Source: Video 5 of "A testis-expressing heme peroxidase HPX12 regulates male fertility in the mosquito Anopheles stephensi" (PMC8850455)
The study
The authors inject double-stranded RNA into the thorax of 1-2-day-old male Anopheles stephensi to knock down HPX12, an antioxidant-family enzyme expressed in the testis, with dsLacZ as the control injection. They then examine the male reproductive organs, the sperm and fertility.

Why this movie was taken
It appears to belong to the set of live recordings (Videos 1-6) cited for sperm motility. A freshly dissected male reproductive organ is covered with a coverslip and pressed gently so that it ruptures and releases live sperm into saline. Transmitted-light microscopy, 40x objective (400x magnification), camera on the microscope; no fluorescent marker or stain is indicated. Single panel with black side borders. The caption is only the video number and nothing is printed in the first and last frames, so whether this is a control or an HPX12-knockdown male is unsure. Frame interval, duration and scale are not given. The first and last frames show different fields.

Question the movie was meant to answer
Do sperm released from the male reproductive organ move, and if so, how?

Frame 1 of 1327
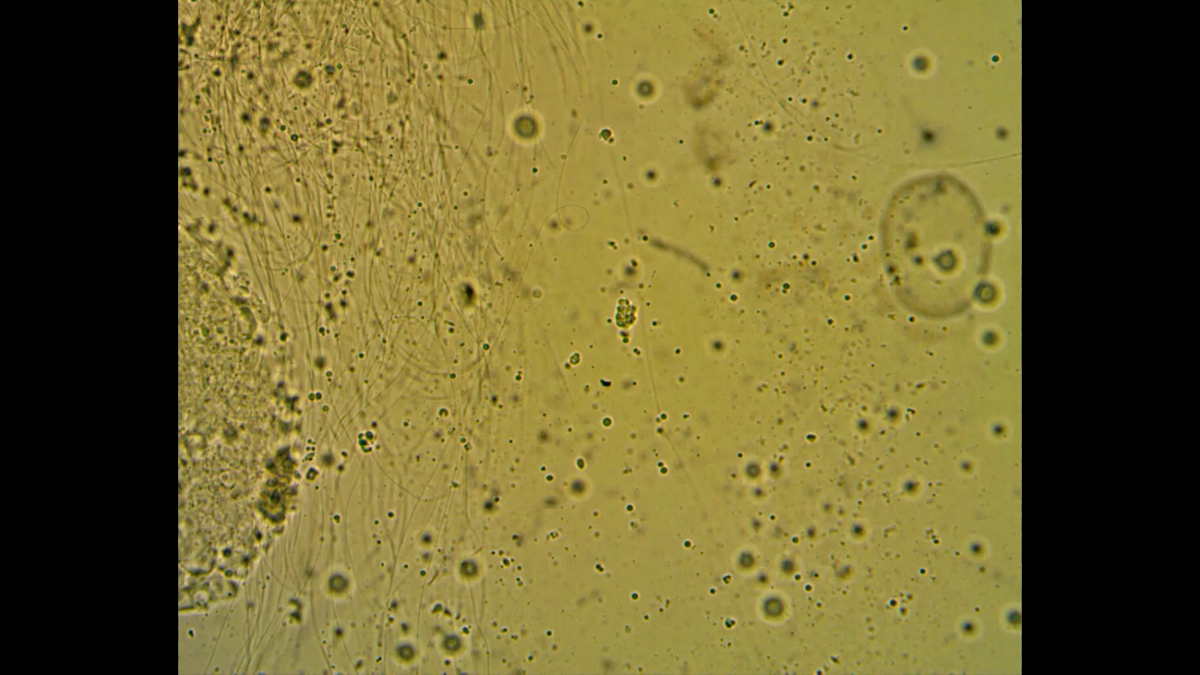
The male reproductive tract of this *Anopheles stephensi* has been ruptured and has released mature sperm: long, hair-thin threads fan out in a loose, roughly parallel sheaf beside a granular mass that is probably torn testis or accessory-gland tissue. The parallel order probably persists from the organ, since insect sperm develop in aligned cysts and are stored in bundles. A few sperm have separated into the saline, one bent into a small loop. The scattered round droplets and granules are probably lipid, gland secretion and cell contents freed by the rupture.

Nearly all of each thread is flagellum. In mosquito sperm generally, axonemal dyneins slide microtubules to bend the tail, using ATP, with mitochondrial derivatives running alongside. In life, seminal secretions accompany sperm into the female, where motility matters for storage and fertilization. Mitochondrial respiration also makes peroxides, and sperm membranes are easily oxidized, so a testis peroxidase such as HPX12 could protect the tail's function; that is the idea behind the knockdown.

The sperm here are released and look largely intact, but a single frame cannot show whether they beat. Coming frames must separate flagellar waves from passive drift with the fluid. Whether this male is a control or a knockdown is unknown.

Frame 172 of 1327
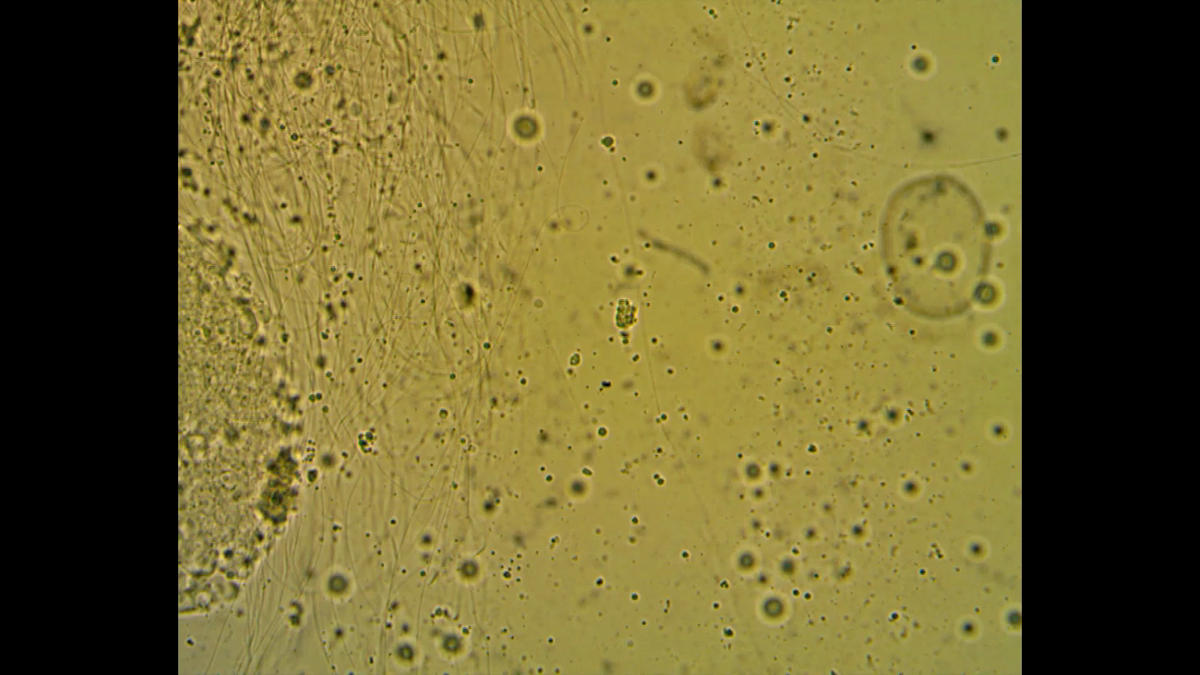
Most of the released sperm keep their positions and shapes over this interval, with no clear swimming. The sheaf stays beside the torn tissue, and the separated sperm with the small loop holds nearly the same bend; a travelling flagellar wave would be expected to reshape it. A few tails near the sheaf's outer edge do shift slightly sideways. Weak bending, passive flexing in moving fluid or a change of depth could each explain this.

The saline itself is flowing slowly. Fine free granules drift about one granule width, most of them the same way, roughly along the sheaf, with jostling on top, while the larger droplets and tissue stay put. The coverslip pressure that ruptured the organ probably drives this, so granules moving near tails are not evidence of beating.

So dynein-driven bending in most tails is off, too small to see, or fast enough to be missed. In *Culex*, kinase signalling takes part in switching flagellar motility on (PMC9934393), so stillness need not mean damage. Adhesion to glass, compression, lost ATP or HPX12 knockdown are alternatives that this interval cannot separate.

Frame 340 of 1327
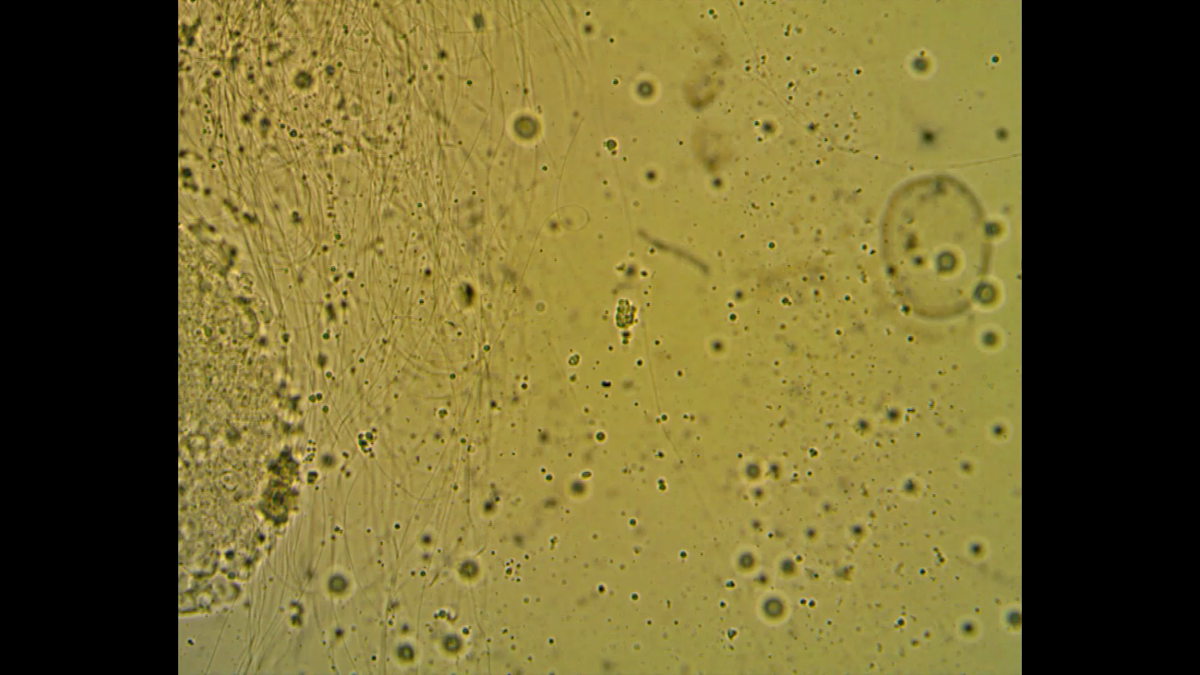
Most released sperm remain still, so the quiet seen earlier was not a brief pause. The small loop keeps its bend, and the lone tail beside the granule cluster keeps its course, with only its far end becoming slightly clearer or shifting, as thermal flexing or a small depth change could do. No tail in view shows a clear travelling bend or net advance, although a fast, small beat could still be missed, and a few outer tails still shift slightly.

The finest granules keep drifting along the sheaf in one shared direction, somewhat more slowly than before and now also edging away from the tissue, while larger droplets stay put. The saline is therefore fluid and flowing slowly, with Brownian jostling superimposed, and the flow seems to be settling. The tails hold their shapes in this moving fluid, so they are probably anchored by tissue, neighbours or glass. Dynein-driven bending is probably inactive or very weak in most of them; missing activation signals, depleted ATP and damage remain possible, and stillness alone does not identify a knockdown.

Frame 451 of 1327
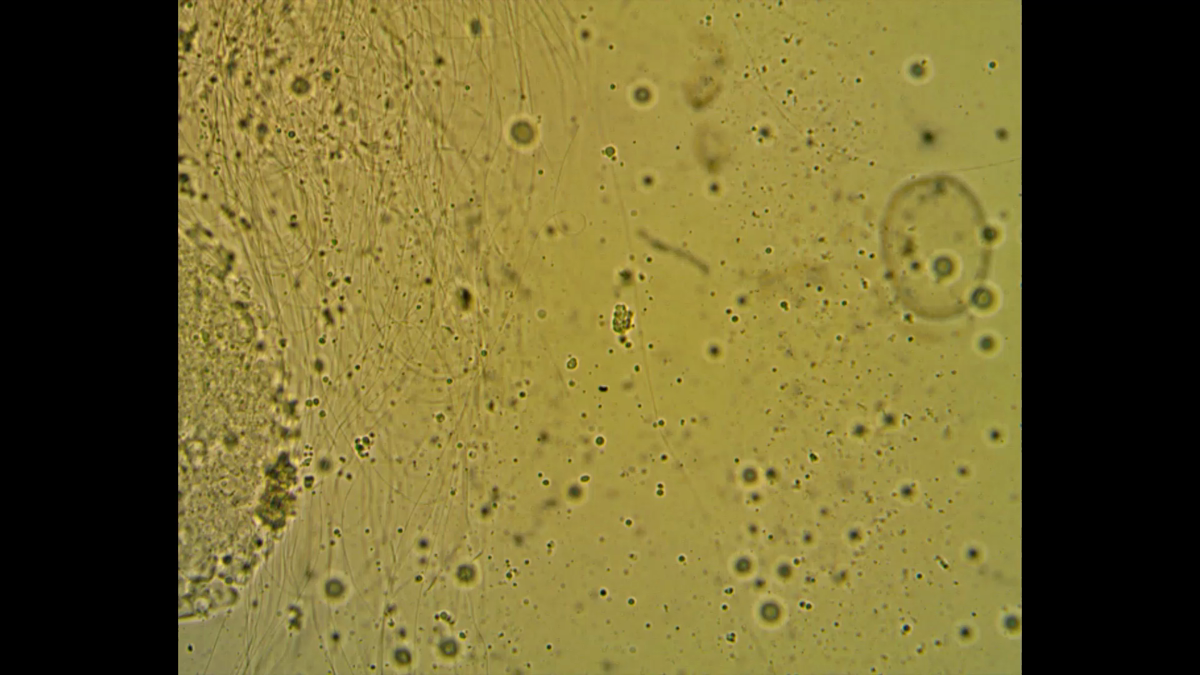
The released sperm still show no flagellar beating. The sheaf, the loosened tails and the torn tissue make the same slight shift together, along with the attached granule clusters and larger droplets. Active swimming would move each sperm relative to its neighbours, so this common displacement is probably stage or slide movement, especially as the short rod and large ring stay fixed and are likely dirt in the light path. The small loop keeps its curve but fades, and the long tail far from the sheaf becomes harder to follow, probably through a small depth change rather than bending.

Fine granules still rearrange independently, so the saline remains fluid around the quiet flagella. The continued stillness strengthens the case that axonemal bending is inactive or very weak in most visible sperm, but it adds nothing to separate unactivated sperm from those that are damaged, stuck or out of ATP.

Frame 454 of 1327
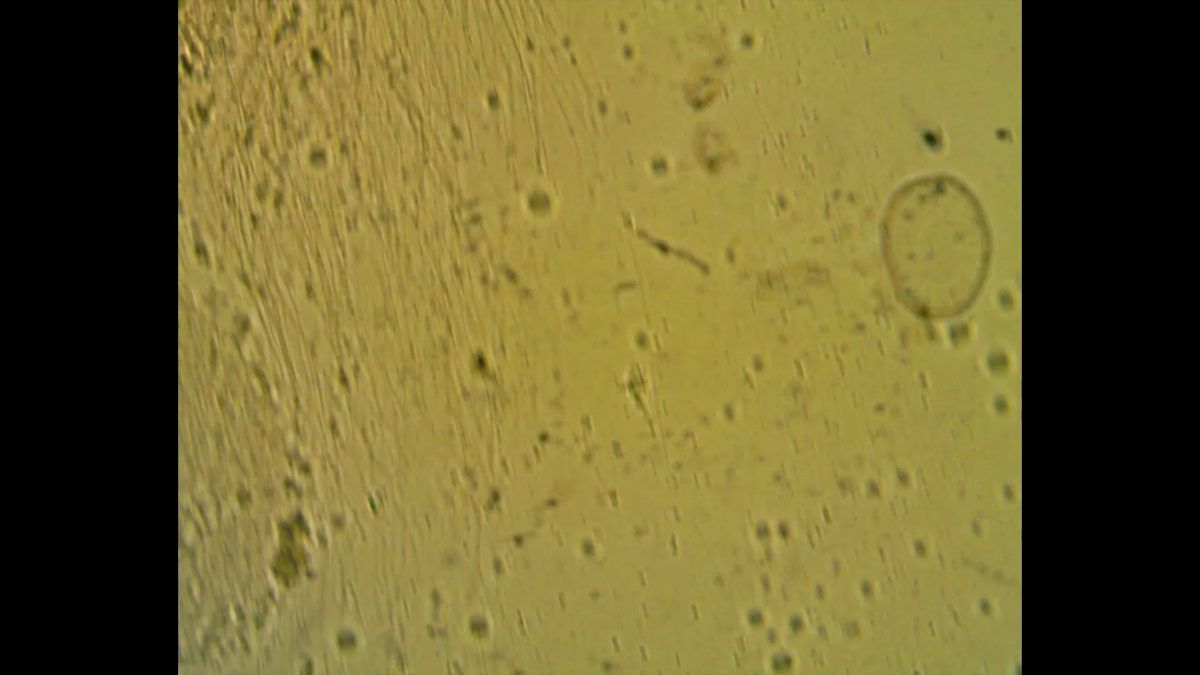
The sperm have not started swimming: the whole preparation is being carried past the objective, almost certainly because the operator is moving the stage. The sheaf, torn tissue, dark granule clump and free droplets all travel the same way by about the same distance within three frames, whereas self-propelled sperm would move along their own axes and at their own speeds. The short rod and large ring stay put, which supports the earlier reading that they are dirt in the light path and not cells.

Motion blur draws granules into short streaks and makes the sheaf look straighter and more parallel, because tails lying across the movement are smeared away. That is not flagella straightening or sperm re-bundling. The small loop and crossing tails can no longer be followed, so this interval says nothing about axonemal bending. The earlier stillness remains the evidence for this field, and other sperm in the preparation might behave differently.

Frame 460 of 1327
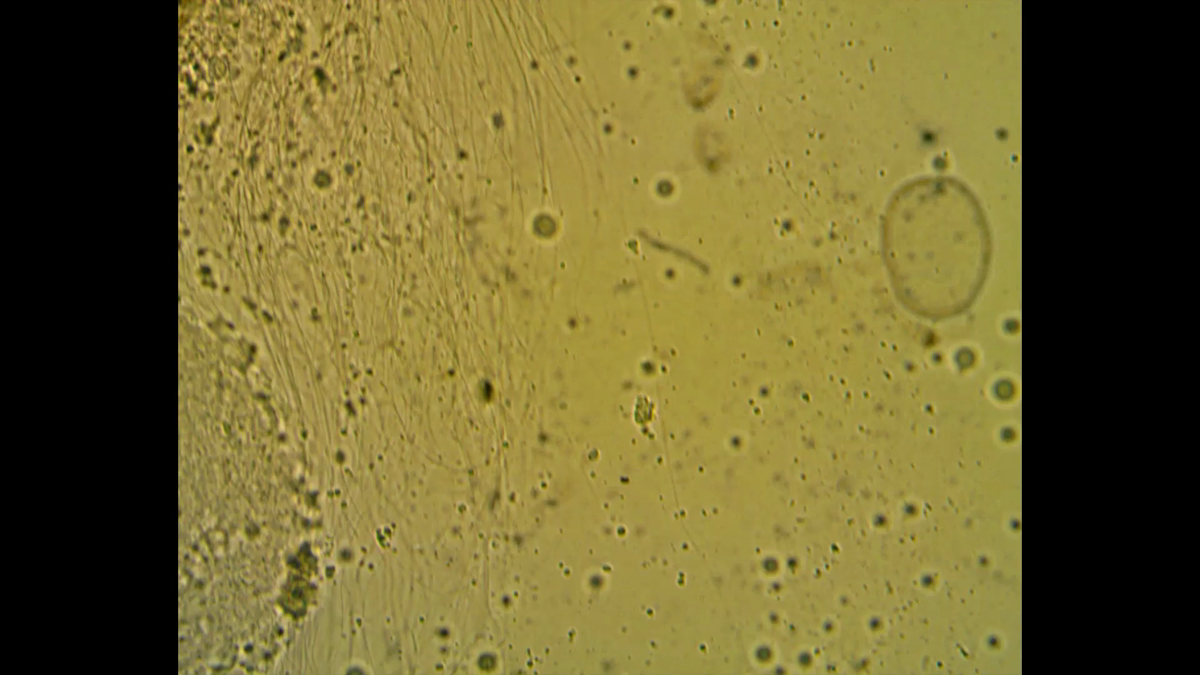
The sperm came through the stage movement with their arrangement intact, and no tail shows swimming of its own. As the movement slows or stops, granules return from streaks to round dots, confirming that the extra straightness was blur. The sheaf, torn tissue, dark clump and droplets have shifted together by similar amounts.

Tails running across the sheaf can be traced again, including gently curved ones beside the torn tissue, and a very long, fine thread, probably a single flagellum, extends through the saline past a small granule cluster. Such smooth, shallow curves fit slack, elastic axonemes at rest better than dynein-driven waves, although one sharp view cannot exclude beating.

The tails still line the edge of the granular tissue and were not visibly sheared from it, so they probably remain partly held by tissue, neighbours or glass. Tethering alone would not stop a live flagellum from bending, so inactive or weak dynein remains the likelier explanation.

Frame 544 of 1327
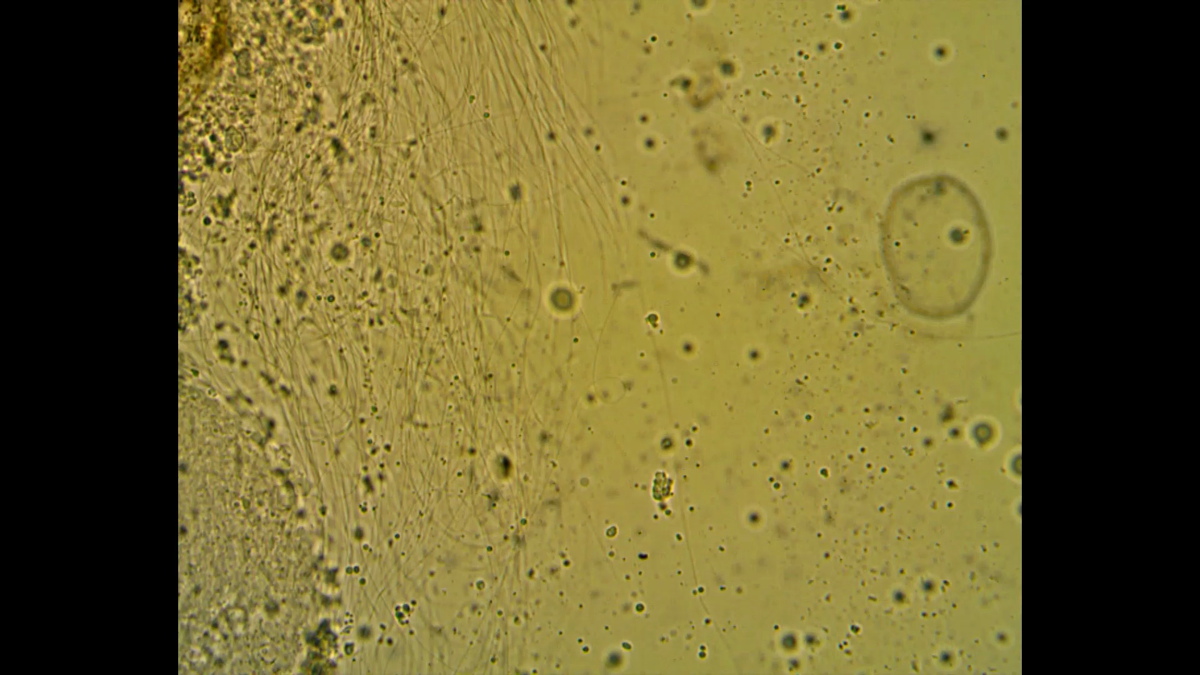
Most released sperm stay quiet in the short pauses between stage movements, and their tails hold their bends. A broad arc near the granular tissue and several tails crossing the sheaf keep nearly the same curves, whereas travelling dynein-driven waves should reshape them. Tails, tissue, granule clusters and droplets creep together midway through the interval and are carried farther late in it, which is stage movement, not swimming.

One place near the inner part of the sheaf may be an exception. As it comes into view, faint curved segments there look different from one pause to the next while neighbouring tails match. This could be a bending flagellum, but the pauses are too short, and the place too close to the edge of the field, to be sure.

More fine tails can now be followed into open saline, including long single threads far from the sheaf. Sperm this well separated are less likely to be immobilised by crowding, although they may still stick to glass. The newly exposed amber mass within the torn tissue is probably pigmented tissue of the reproductive tract; its identity is uncertain, and it does not reveal the male's treatment.

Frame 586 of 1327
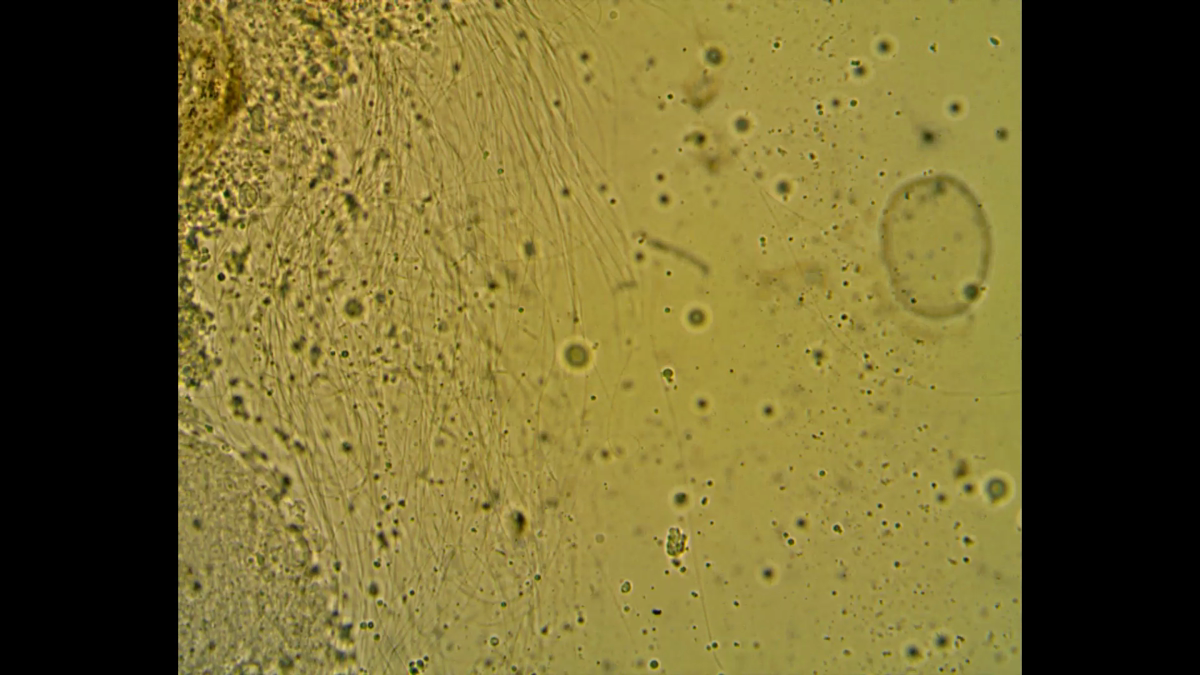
Most released sperm remain quiescent while the stage is still, in the first half of this interval: tails in the sheaf hold their curves and crossings, including one thin tail lying obliquely across its neighbours. Near the inner part of the sheaf, though, a few curved segments change between successive images more than the tails beside them. At least one flagellum there is probably bending, though the still period is short.

In the second half the sheaf, torn tissue and free droplets all shift the same way by nearly the same distance while the rod and ring stay fixed, so this is another stage movement rather than swimming. The oblique tail then becomes harder to trace, probably through blur or a small focus change.

The sheaf comes through the move with its fan-like order and its place along the torn tissue preserved, so most of its tails are passive and the order probably remains from storage in the organ. The long single threads in open saline also keep their shallow curves.

More of the amber mass is now exposed, with a rounded, darker edge; it could be pigmented sheath or attached fat body, but this is a guess.

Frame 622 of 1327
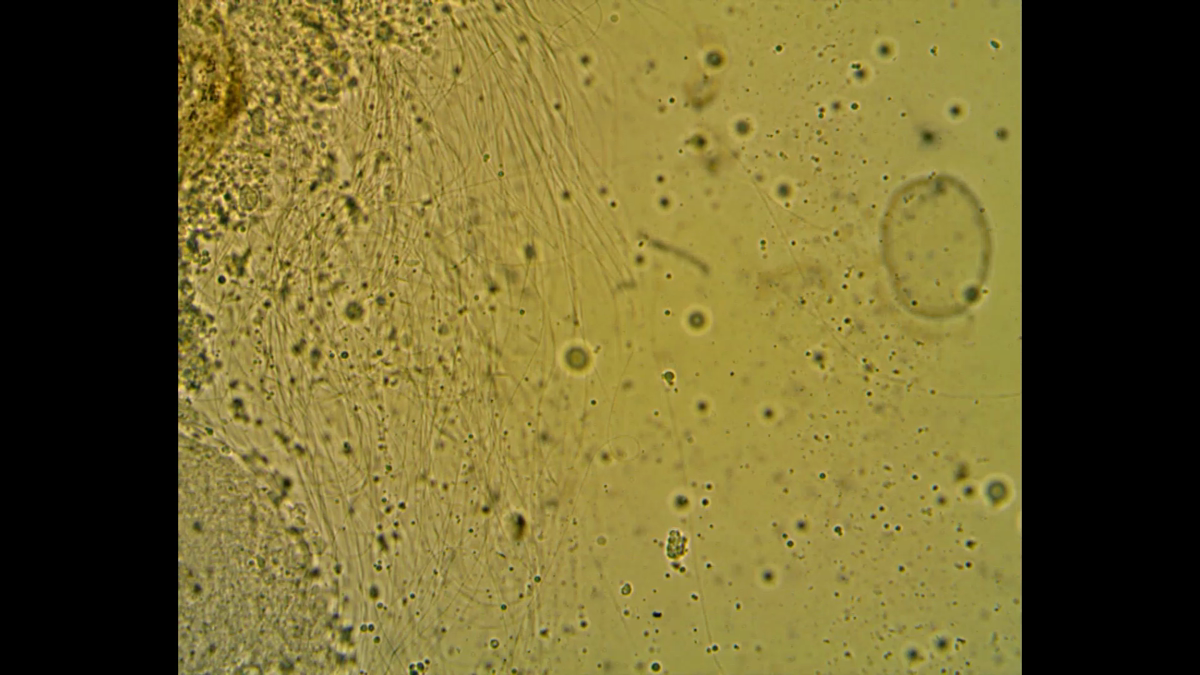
Part of the sheaf is active: in its inner part, close to the torn tissue, thin curved threads change shape from image to image, forming arcs that appear, straighten and reappear, while neighbouring tails stay put. Passive flexing in slow flow should move neighbours alike, so at least one flagellum here is probably bending under its own dynein motors. It makes no clear net advance yet, perhaps because it is trapped among its neighbours.

Most other sperm stay quiescent: tails along the torn tissue keep their curves and crossings. Several thin tails lying across the sheaf become traceable together, including a long oblique one running past a dark granule clump, which then holds its course. Such a joint appearance without movement along the tails fits a small focus change, and the picture does become slightly sharper.

The sperm therefore lie at several depths in the saline, with criss-crossing single tails over or under the more parallel sheaf. Many probably slipped free during the rupture. Missing activation, lost ATP, sticking and damage all remain possible for the quiet majority, but not every sperm here is dead or immotile.

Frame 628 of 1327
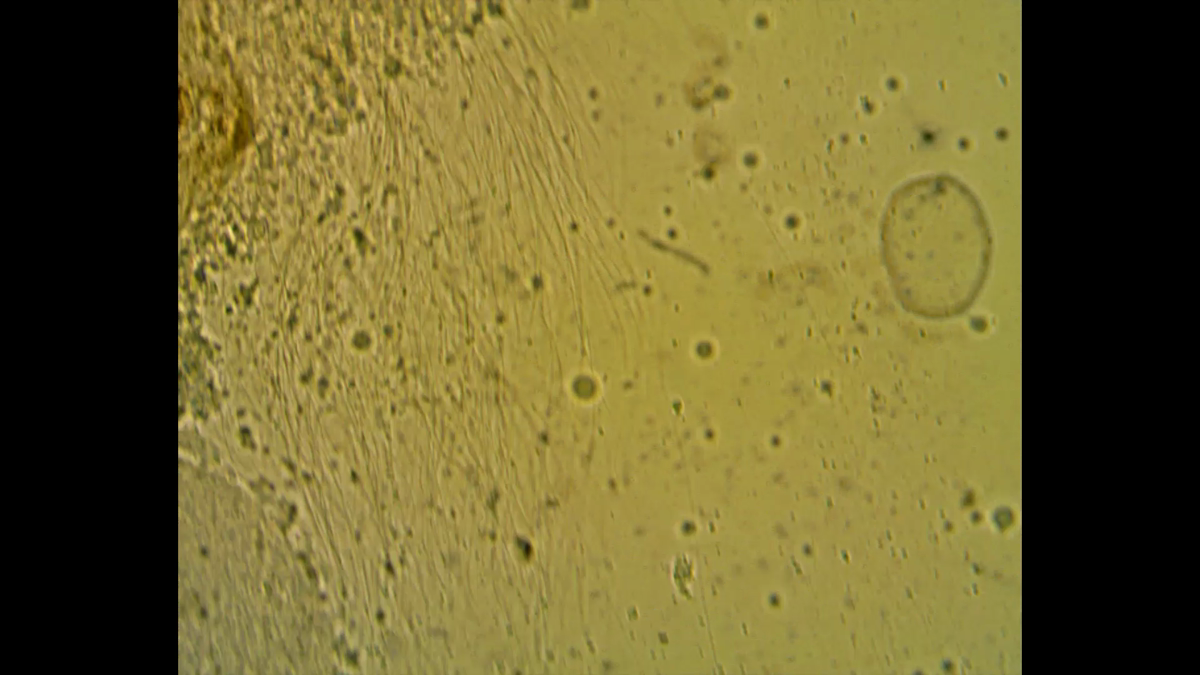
The preparation is carried past the objective by another stage movement, and no swimming can be read from these moments. The sheaf, torn tissue, amber mass and free droplets all shift together by about the same distance, roughly along the length of the sheaf. Swimming sperm would instead separate from the droplets around them and from one another.

The criss-crossing single tails that had just become traceable disappear again, while the sheaf looks more uniformly parallel. This repeats the motion blur seen in the first stage movement, with granules drawn into streaks, so those sperm have probably neither straightened nor rejoined the sheaf.

The sheaf keeps its place along the tissue as it is carried, consistent with most flagella moving passively with their surroundings. The blur hides the inner sheaf where a tail was bending, so it cannot show whether that continues. The male's treatment remains unknown.

